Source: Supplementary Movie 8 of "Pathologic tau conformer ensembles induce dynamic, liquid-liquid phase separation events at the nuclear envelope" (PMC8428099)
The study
The authors add brain extract containing misfolded tau to cultured human cells that make a fluorescent tau reporter, then follow the reporter by live imaging and other assays.

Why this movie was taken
It is one of several time-lapse recordings of seeded reporter cells; a companion movie used extract from non-transgenic mice. The cells are a clonal HEK293-derived line (DS1) stably expressing the four-repeat domain of human tau, with two disease-linked mutations, fused to YFP. They were treated with S1 brain fractions from aged TgTauP301L mice with neurological signs. By the general methods, imaging began about 6 days after seeding, on a laser scanning confocal microscope at 37 °C. Single greyscale panel, presumably the YFP-tau signal (brighter means more reporter); no other marker is stated. One frame every 10 min; the printed clock (h:min) runs from 00:00 to 07:10. Scale bar 10 µm. The focal plane is not stated.

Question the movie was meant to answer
How is the tau reporter signal arranged in seeded cells, and does its position or form change over several hours, within a cell or relative to its neighbours?

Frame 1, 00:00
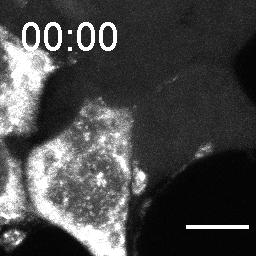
These HEK293-derived cells make the four-repeat domain of human tau fused to YFP, so the signal shows the cells' own reporter and not the unlabelled brain-derived seeds. In the companion movies with non-transgenic extract, the reporter stays diffuse and fills nucleus and cytoplasm almost equally. In other work, misfolded tau that enters a cell recruits this soluble pool into growing assemblies, which can pass to neighbours by cell contact (PMC7721367). About six days after seeding, the movie asks whether established assemblies still move or change form.

The central cell already holds its reporter unevenly. Its cytoplasm is rich in tau, while the large, dimmer rounded area is probably the nucleus, sprinkled with fine puncta and holding an irregular cluster about 2 µm across. That pattern fits seeded aggregation inside the nucleus as well as the cytoplasm, although one optical plane cannot exclude cytoplasmic tau above or below, and brightness alone does not prove misfolding. Dim, rounded patches in the cytoplasm are probably vacuoles or organelles that exclude tau. The bright neighbours resemble it. Two faint cells, meeting at a seam beside it, keep a smooth reporter like the control cells, so they are probably unconverted, whether or not they also express less. Small tau-containing bodies lie just outside the central cell; they could be cell processes, shed fragments or vesicles.

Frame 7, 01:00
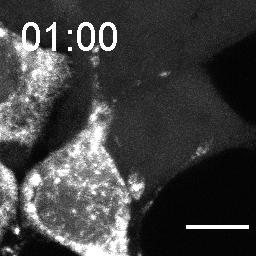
The central cell is remodelling its shape while its tau stays aggregated in small pieces. Over the hour its broad, ragged upper end draws in steadily to a tapered process, trailed by a thin, beaded tau-containing strand. This is probably actomyosin-driven retraction that leaves a retraction fibre, although outgrowth of a process could look similar.

Within the probable nucleus, the compact cluster is replaced by a looser group of puncta by 00:10, so it broke up, rotated or left the focal plane. From 00:40 one compact punctum can be followed from frame to frame, usually with a fainter companion about 2–4 µm away, which suggests lasting inclusions rather than a flickering background. The cytoplasmic rim stays almost continuous until 00:50, then at 01:00 shows discrete tau-rich foci about 1–2 µm across. They could be coalescing aggregates or ones newly brought into focus, and one frame cannot decide.

The tau-containing body beside the cell persists but changes shape, with no visible transfer. A small punctum along the seam between the faint cells drifts roughly 2 µm toward the central cell's process, perhaps carried by cell movement.

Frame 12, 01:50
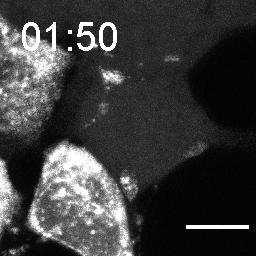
The central cell is pulling away from its extended process and leaving tau behind. From 01:10 to 01:40 the neck thins while a tau-rich swelling stays on the far side. By 01:50 the cell has a rounded end, and a body about 3.5 µm long and a beaded trail lie beyond it, with the body at the seam between the faint cells. The body shifts about 3 µm away from the cell in that last step, suggesting recoil of a stretched tether. This favours retraction over outgrowth, although a thin connection could persist out of focus. In other migrating cells, vesicles about 2 µm wide form on such retraction fibres and are left behind (PMC11473597), but nothing here marks a membrane. The faint cells remain diffuse: the deposit shows shedding, and whether either cell takes it up is not yet visible.

Inside the retracting cell, cytoplasmic tau packs into a cap behind the withdrawn edge, probably by crowding. The discrete foci seen at 01:00 merge into a continuous rim by 01:20, arguing against stable, separate aggregates. The probable nucleus is indented by a tau-rich fold at 01:20, and brighter clumps overlie its margin by 01:50; a compact punctum there persists throughout.

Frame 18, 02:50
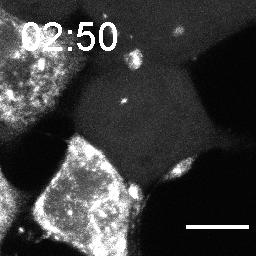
Shed tau is now spreading over both faint cells, making them candidates for uptake. The beaded trail condenses by 02:00, and from 02:10 a punctum about 1 µm long persists within one cell's outline, switching between a dot and a short rod, probably as it tumbles. The punctum that had drifted along the seam apparently leaves it, blurs and splits, then gathers by 02:50 into a soft dot about 6 µm inside the other cell's outline. Either may be internalised or merely stuck above or below the cell. The surrounding reporter stays diffuse, so seeding is not shown. The larger body rounds up at the seam, as a severed, membrane-bound fragment would.

In the central cell, the tau cap disperses into clumps and the tip sharpens again by 02:50, when a faint thread appears beside it; the crowding was reversible. The probable nucleus clears, yet a compact punctum is traceable within it from 02:10, suggesting a stable inclusion. A tau-rich band beside it borders a second dim compartment, perhaps a nuclear lobe. The adjacent body looks ring-like at 02:20–02:30, then compact against the cell at 02:50; fusion is not evident.

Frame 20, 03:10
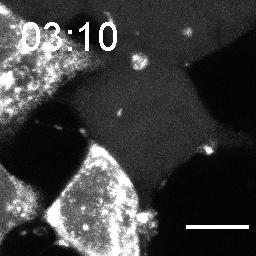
The central cell is shifting bodily away from the tau-rich neighbour across the gap, carrying most of its tau and leaving a little in a thin strand. The strand shows separate beads by 03:10, as a stretched retraction fibre would; a tether to that neighbour is possible, but no transfer is visible. Two compact puncta in the probable nucleus travel about 2–3 µm with the cell, strengthening the case for stable inclusions, while cytoplasmic tau redistributes into dense corners. The compartment beyond the tau-rich band is now mottled with dark holes, which fits vacuolated cytoplasm better than the suggested nuclear lobe.

The extracellular or cell-surface bodies behave differently. One slides about 5 µm along the faint cell's border while contracting from a spindle to a compact dot, whereas the one against the central cell moves with it, so probably remains attached. Within the faint cell's outline, the punctum jumps nearly 2 µm by 03:10 while the border stays nearly still. That could be intracellular transport or movement on the surface; its surroundings remain diffuse, with no visible seeding.

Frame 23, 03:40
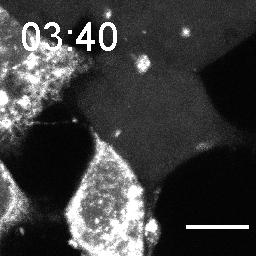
The central cell keeps contracting while its tau stays in persistent assemblies. Its side corner draws in about 3 µm, mostly in the first 10 minutes, and its tip sharpens into a fine process by 03:40. The two puncta in the probable nucleus shift and tilt together, staying roughly 3 µm apart, as inclusions held in one body would. The cytoplasmic tau band packs into coarse clumps along the cell's edge, replacing the vacuolated region in this plane.

The adjacent body is separated from the cell by a dark gap at 03:40, which weakens my earlier view that it was attached. The strand becomes a taut line from the tau-rich neighbour to a bead at the faint cell's border, so it may be anchored to that neighbour; no transfer is evident.

Within one faint cell's outline, the punctum first moves slightly away, then about 4 µm toward the central cell's tip, which fits intracellular transport or surface drift. In the other, the dot sharpens and gains more than half again in signal while the shed body at the seam changes little. That could be tau accumulating or the dot entering focus. Both cells otherwise stay diffuse, so seeding is unproven.

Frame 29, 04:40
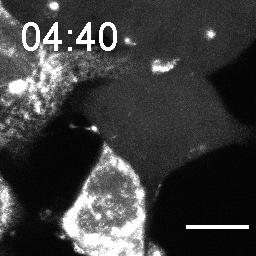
The tau-rich neighbour is spreading along the faint cells' border: its granular edge advances about 7 µm as a thinner, dimmer sheet, probably a lamella, becoming clear after 04:00. Behind it, near a smooth dim area that is probably its nucleus, a compact inclusion about 3 µm across moves with the cell without dispersing, so it is a candidate for a durable aggregate in a mobile cell.

The strand's link to this neighbour fades by about 04:20–04:30. The shed punctum touches the central cell's tip by 04:10, and a larger body lies just off the tip at 04:20. Two beads occupy the shortened strand by 04:30, and the brighter one is within about 3 µm of the tip by 04:40. It may be the strand's own bead drawn in, or the tip body moved outward; both fit tether release better than delivery to the neighbour. The punctum's contact with the tip weakens my uptake interpretation, although a weak speck remains inside the faint cell's outline.

The dot over the other faint cell keeps brightening slowly. The central cell's probable nucleus retains puncta, but tau-rich clumps cross it by 04:40. The border body becomes a crescent in the last step. The faint cells otherwise remain diffuse.

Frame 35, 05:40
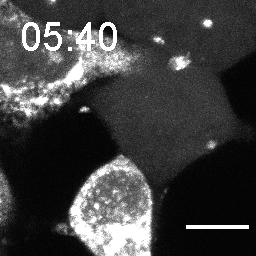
The central cell continues to retract, so its tau is rearranged along with the cell body. A short process projects at 04:50, where the strand's brighter bead had been, then withdraws; the bead has probably rejoined the cell. Between 05:00 and 05:10 the side corner draws in, leaving a small tau-containing body beside it. Tau-rich cytoplasm cleaves the probable nucleus at 05:10 and masks part of it at 05:20. By 05:40 the nucleus is again a broad oval with several puncta, so this was reversible indentation or tilting. Their varying number need not mean new aggregates.

The tau-rich neighbour is moving its body up behind its lamella. Its probable nucleus spreads forward, bordered by a dense tau crescent, and tau fills the lamella. The compact inclusion can no longer be told from this crescent, so my case for its durability weakens.

A small remnant of the strand stays as a dot nearer the neighbour, without visible uptake. The dot over the second faint cell peaks at 05:20, about three times its 02:50 signal, while the seam body stays nearly steady. Tau may be accumulating there, but height within the plane could contribute. Both faint cells otherwise stay diffuse, so seeding is suggested at most.

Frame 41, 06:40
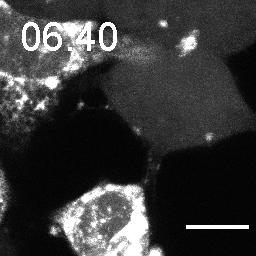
The clearest event is at the faint cells' border, where two tau bodies probably merge. The dot that had brightened over one faint cell closes on the larger shed body by 06:00. At 06:10 the dot is reduced to a speck, the body extends toward it, and the body's signal has risen by about a quarter, most of what the dot lost. It stays higher through 06:40, so fusion or stacking fits better than the dot leaving focus. A second dot nearby remains separate. This joins assemblies already present and does not show conversion of the cells' soluble reporter, which remains diffuse apart from occasional faint specks.

The central cell withdraws about another 6 µm by 06:10, re-extends about 3 µm by 06:30, then draws back slightly. Fine tau beads along the seam and the tapering faint cell suggest that the two are separating, leaving adhesive threads. The dense cytoplasmic tau passes from below the probable nucleus to its flank by 06:20 and narrows it, as nuclear turning or cytoplasmic flow would do. Puncta persist inside, although individual identities are uncertain.

The tau-rich neighbour pulls back its granular lamella by 06:10, then re-extends a dimmer sheet. Its tau crescent resolves into compact clumps that move with the cell body, partly restoring the case for a durable inclusion.

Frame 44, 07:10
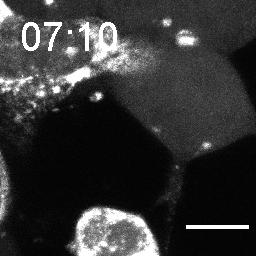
The central cell's visible end becomes a dome as the cell withdraws out of the field, taking its aggregated tau with it. Its angular corners disappear by 06:50 and its edge withdraws nearly 4 µm, leaving faint threads along the faint cell's seam. Loss of adhesion under cortical tension probably drives this; early mitotic rounding is possible, but no division is seen and the rest of the cell is outside view. By 07:10 dense tau splits the dim interior into a mottled lobe and a smoother one. If only the smooth lobe is nucleus, some puncta I called intranuclear may be cytoplasmic.

The tau-rich neighbour pushes its nucleus and granular lamella over or against the faint cell. A compact clump beneath its nucleus moves forward about 4 µm while stretching into a bar, so its tau assembly persists but is deformable or composite.

The enlarged border body keeps its extra signal and settles into a bright mass with a thin arc above it, suggesting a hollow vesicle or bleb or two apposed pieces; a dot beside it remains separate. After seven hours the faint cells' own reporter remains diffuse: tau shedding, contact and probable merging of shed bodies, but no demonstrated seeding.

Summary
Misfolded tau from the brain extract is expected to recruit the cells' own soluble tau-YFP into assemblies; the seeds themselves are unlabelled. Here, about six days after seeding, the bright cells hold reporter in dense cytoplasmic regions, clumps and fine puncta from 00:00. Two adjoining faint cells keep a smooth reporter like cells given non-transgenic extract.

The assemblies are repeatedly rearranged as the cells move. The central cell retracts its broad end, and by 01:50 a tau-rich body and beaded trail lie beyond it. Its cytoplasmic tau shifts between cap, clumps and rim. By 07:10 its visible end is a dome withdrawing from the field, probably through lost adhesion and cortical tension.

The tau-rich neighbour, briefly linked to a thin strand at 03:40, advances over or against the faint cells from about 04:00. Its granular tau becomes a crescent at 05:40 and compact clumps by 07:10. Tau bodies collect at and over the faint cells. One dot brightens about threefold from 02:50 to 05:20, then probably merges with the larger shed body at 06:10.

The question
The movie answers this partly. Bright cells hold tau as dense cytoplasm, clumps and puncta, some apparently within the nucleus (00:00, 03:40, 05:40). Position and form clearly change over hours: cytoplasmic tau moves from rim to cap to clumps, and the neighbour's granular tau becomes a crescent (01:50, 03:40, 05:40).

Relative to neighbours, tau-containing material leaves the central cell's retracting process and remains at or over the faint cells (01:50, 02:50). One shed piece later returns to the central cell's tip (04:10), so lying within an outline is not proof of uptake. Transfer and new seeding are not shown: a dot over one faint cell grows brighter, but the cells' own reporter stays diffuse at 07:10. One plane sampled every 10 minutes, without membrane or nuclear markers, cannot separate true rearrangement from focus changes, or prove that bright tau is misfolded.

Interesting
1. Shed tau bodies outlast the process that left them and probably coalesce. At 06:10 one nearly vanishes as its larger neighbour gains about a quarter in signal, most of what the first lost. I am fairly sure of shedding and merging or stacking, unsure whether a membrane surrounds them; in other cells, vesicles form on retraction fibres (PMC11473597). A membrane dye, z-stacks and seeding tests with isolated fragments would help.

2. Puncta in the dim central compartment travel with the cell while cytoplasmic tau reorganises. They may be stable intranuclear inclusions, with different exchange from the cytoplasmic pool. Confidence is moderate at best, since the 07:10 lobes make the nuclear boundary doubtful. A nuclear marker, z-stacks and photobleaching would test this.

3. The faint cells' reporter stays diffuse despite hours of contact, although the line is clonal, while one dot over them brightens. The dot may recruit soluble tau, gather shed pieces or rise into focus. Bright cells may express more reporter or retain more of it in aggregates; the faint ones may simply lack internal seeds. These causes are guesses. Z-stacks, a marker for donor tau and a reporter made only in the recipient could distinguish them.

